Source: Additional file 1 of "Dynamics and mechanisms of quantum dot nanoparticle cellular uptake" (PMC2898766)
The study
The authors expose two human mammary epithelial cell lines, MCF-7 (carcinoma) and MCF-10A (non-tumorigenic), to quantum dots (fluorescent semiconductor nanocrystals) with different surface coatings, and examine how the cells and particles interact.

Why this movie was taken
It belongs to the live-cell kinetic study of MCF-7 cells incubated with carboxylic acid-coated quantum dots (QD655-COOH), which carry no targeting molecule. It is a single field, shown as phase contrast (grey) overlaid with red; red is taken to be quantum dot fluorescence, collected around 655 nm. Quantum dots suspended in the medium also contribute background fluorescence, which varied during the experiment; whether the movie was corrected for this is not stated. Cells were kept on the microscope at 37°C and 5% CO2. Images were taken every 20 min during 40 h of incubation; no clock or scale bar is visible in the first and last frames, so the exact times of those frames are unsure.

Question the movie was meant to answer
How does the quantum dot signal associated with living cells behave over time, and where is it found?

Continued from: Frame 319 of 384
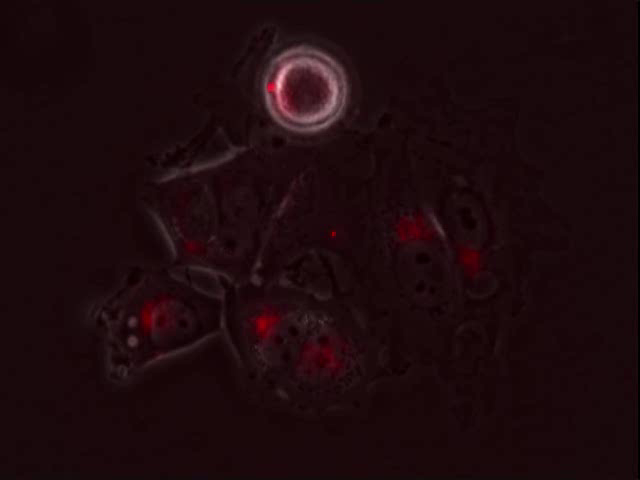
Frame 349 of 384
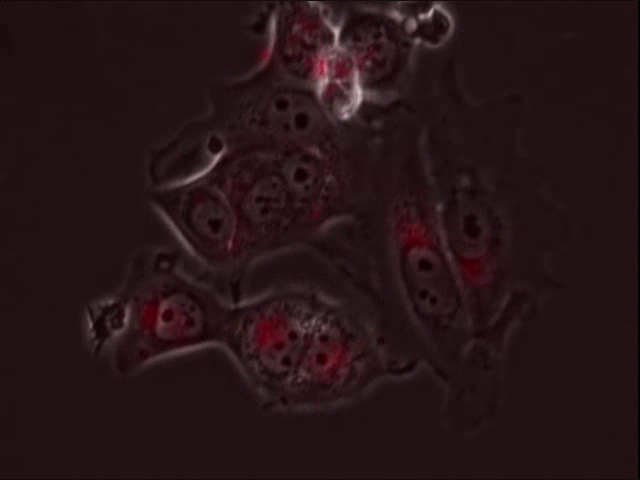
The uppermost cell has divided, confirming mitosis, and its division may have been abnormal. It stayed spherical for one more imaging step and by the next, within 40 min, had become two large lobes with a small third one. Two larger bodies have since flattened, with nucleus-like interiors, while the smaller phase-bright lobe persists between them. Polyploid cells made by fusion often divide into more than two parts, as seen in heat-stressed MCF-7 cells (PMC6721694), so this may be a third daughter, though a bleb or cytoplasmic fragment fits too. The furrows were not resolved.

All three bodies carry quantum dots, so the cargo was partitioned again. The discrete focus separated from the sphere before it divided and now lies at the left body's margin, so it was probably outside the mitotic cell, on or in the neighbouring sheet.

The outer group spread into the central sheet; its bright oblique border vanished and its three nuclei cleared. The host's nucleus moved round to the island side, while one inner daughter keeps a curved bright border. The group also parted from the lower-left daughter. The dark line between the lower pair's nuclei is clear again and their clusters have never merged, which favours two packed cells over failed cytokinesis. Their perinuclear clusters persist, supporting retention.

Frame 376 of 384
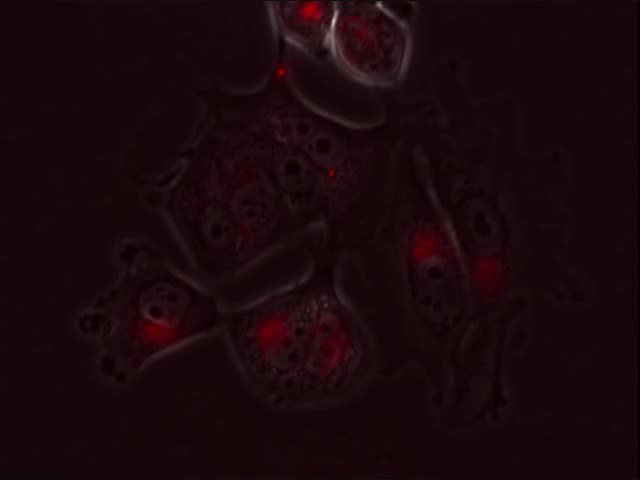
The uppermost daughters have contracted back into compact bodies and are pulling off the island, instead of staying flat as earlier daughters did. Over roughly 3 h, the small lobe between them persisted for most of the interval, then joined the right body's outline late on. This weakens my third-daughter suggestion: a bleb or a lobe still connected to that daughter fits better, though fusion or overlap is possible. A smooth arched edge now separates them from the island, as tension would produce, with a thin strand from the left daughter still attached.

The discrete quantum dot focus sits where that strand meets the island, so it may be adhesion-site or surface cargo. The other focus climbed past the outer group's right-hand nucleus, which barely moved, while the island nucleus slid the other way to meet it. It now lies where a thin dark border between these two nuclei ends, so directed transport is likely but its host is uncertain. The left upper daughter's signal gathered into one compact cluster, while its sister's stayed scattered, so cargo is being reorganized differently after division.

The outer group and lower pair also parted along a lengthening slit. Perinuclear clusters persist, and the lower-left daughter's cluster shifted beneath its nucleus, supporting mobile but retained endosomes.

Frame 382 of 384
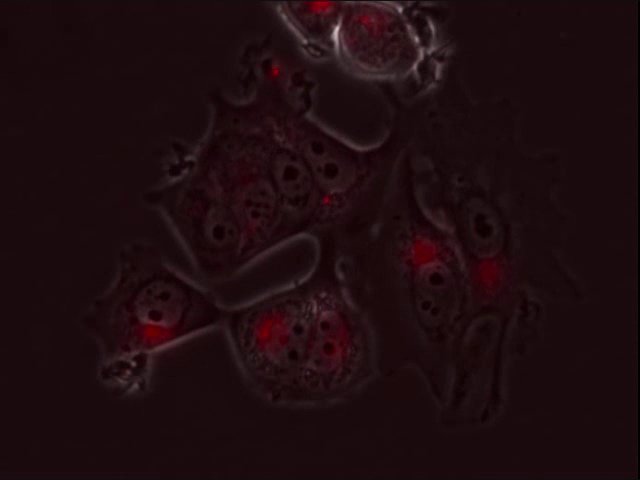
The left uppermost daughter has let go of the island. In about 40 min its strand first thinned, then disappeared, as a tether would when contractile pull exceeds its adhesion. The island margin replied with dark ruffles on both sides of the old attachment point, while the right daughter raised ruffles on its outer flank. Release and protrusion are therefore running together.

The discrete quantum dot focus stayed on the island's ruffling tip when the strand was lost, so it belongs to the island side; surface-bound and internalized cargo both remain possible. The other focus turned back toward the island's centre, in the same direction as the island nucleus and somewhat farther, shifting round its lower side while the outer group's neighbouring nucleus stayed put. That shared movement, within a vesicle-rich zone, favours the island cell as host.

The lower-left daughter drew its several ruffled corners into one vesicle-rich tip, and the slit beside the lower pair became rounder. Perinuclear clusters persist through these shape changes, supporting retained endosomal cargo; nuclei still show no distinct signal.

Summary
MCF-7 cells here form a shifting island: actin-driven ruffling and contraction keep making and breaking contacts while endocytic traffic appears to sort quantum dots toward cell centres. The file holds 128 distinct images, each shown three times; at 20 min apart they span about 42 h. Initially, particles lay at cell borders and corners. By about 6 h, persistent signal appeared beside nuclei; by about 17 h, clustered signal marked most cells. A first mitosis finished by about 3 h, and two neighbouring cells divided by about 14 h; all these daughters carried particles. Ruffles produced phase-bright vesicles, probably macropinosomes, without distinct label. From about 6 h the outer body repeatedly left and rejoined the island. It is probably one cell inside another, and by about 33 h the inner cell had divided while the host's nucleus stayed in interphase. The first division's two sisters apparently fused at about 21 h; their joint cell rounded at about 34 h and divided by about 36 h, and its products then pulled away. Most cells were active and spread at the end, still carrying clusters, so no gross toxicity is evident, though there is no untreated control.

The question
Partly answered. Cell-associated signal moves from borders and margins (frame 1) to a mix of marginal deposits and perinuclear patches (frame 58), then mainly to perinuclear clusters (frames 151, 244, 382). The suspended signal fell to about 40% of its starting level by about 14 h and then changed little, while concentrated signal above background in flat cells roughly doubled between about 11 and 15 h and rose only slowly afterwards. That supports accumulation that slows, followed by retention, but condensing of diffuse signal and flattening of cells also contribute, so it is not a true uptake curve. Clusters survive reshaping and are shared between daughters (frames 127, 349), which fits untargeted uptake into endosomes or lysosomes. Not all gain is uptake: the brightest marginal deposit more than doubled in a single step (frames 28 to 31), as if it captured an aggregate. Nuclei show no distinct signal; overlap in depth explains apparent exceptions. The movie cannot prove internalization or name the compartment, and division and display scaling prevent a rate per cell.

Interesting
1. The outer body is probably a cell-in-cell structure. A curved border separates its nuclei at frame 1, the lower nucleus is crescent-shaped at frame 220, and at frame 283 the inner cell alone rounds up, dividing by frame 298 while the host keeps its nucleolus. Adherent MCF-7 cells undergo entosis (PMC5505699). The label lies in the host, outside the inner outline, so being enclosed may shield the inner cell from particles. Confidence is moderate to high for the nesting, low for the shielding. Membrane and histone reporters with confocal stacks would test both.

2. The first division's sisters lost the bright border between them after frame 187, their clusters merged by frame 208, and both nuclei vanished together into one sphere (frame 304), about one and a half times the volume of the first mitotic sphere. It divided into two main bodies with a small third lobe that later joined one of them. Sister-cell fusion followed by division of the binucleate cell is likely. Confidence is moderate, since membranes are unlabelled. Membrane labels and a dye-transfer test between sisters would help.

3. Cargo is compact in most cells but diffuse in the outer group at frame 382, and differed between sisters after division. Mitotic dispersal followed by unequal regathering is likely for the sisters; in the outer group, a host reshaped by its dividing guest could also scatter it. Confidence is moderate for the pattern, low for the cause. LAMP1 and centrosome markers, dynein inhibition and volume-integrated fluorescence in sisters would test it.

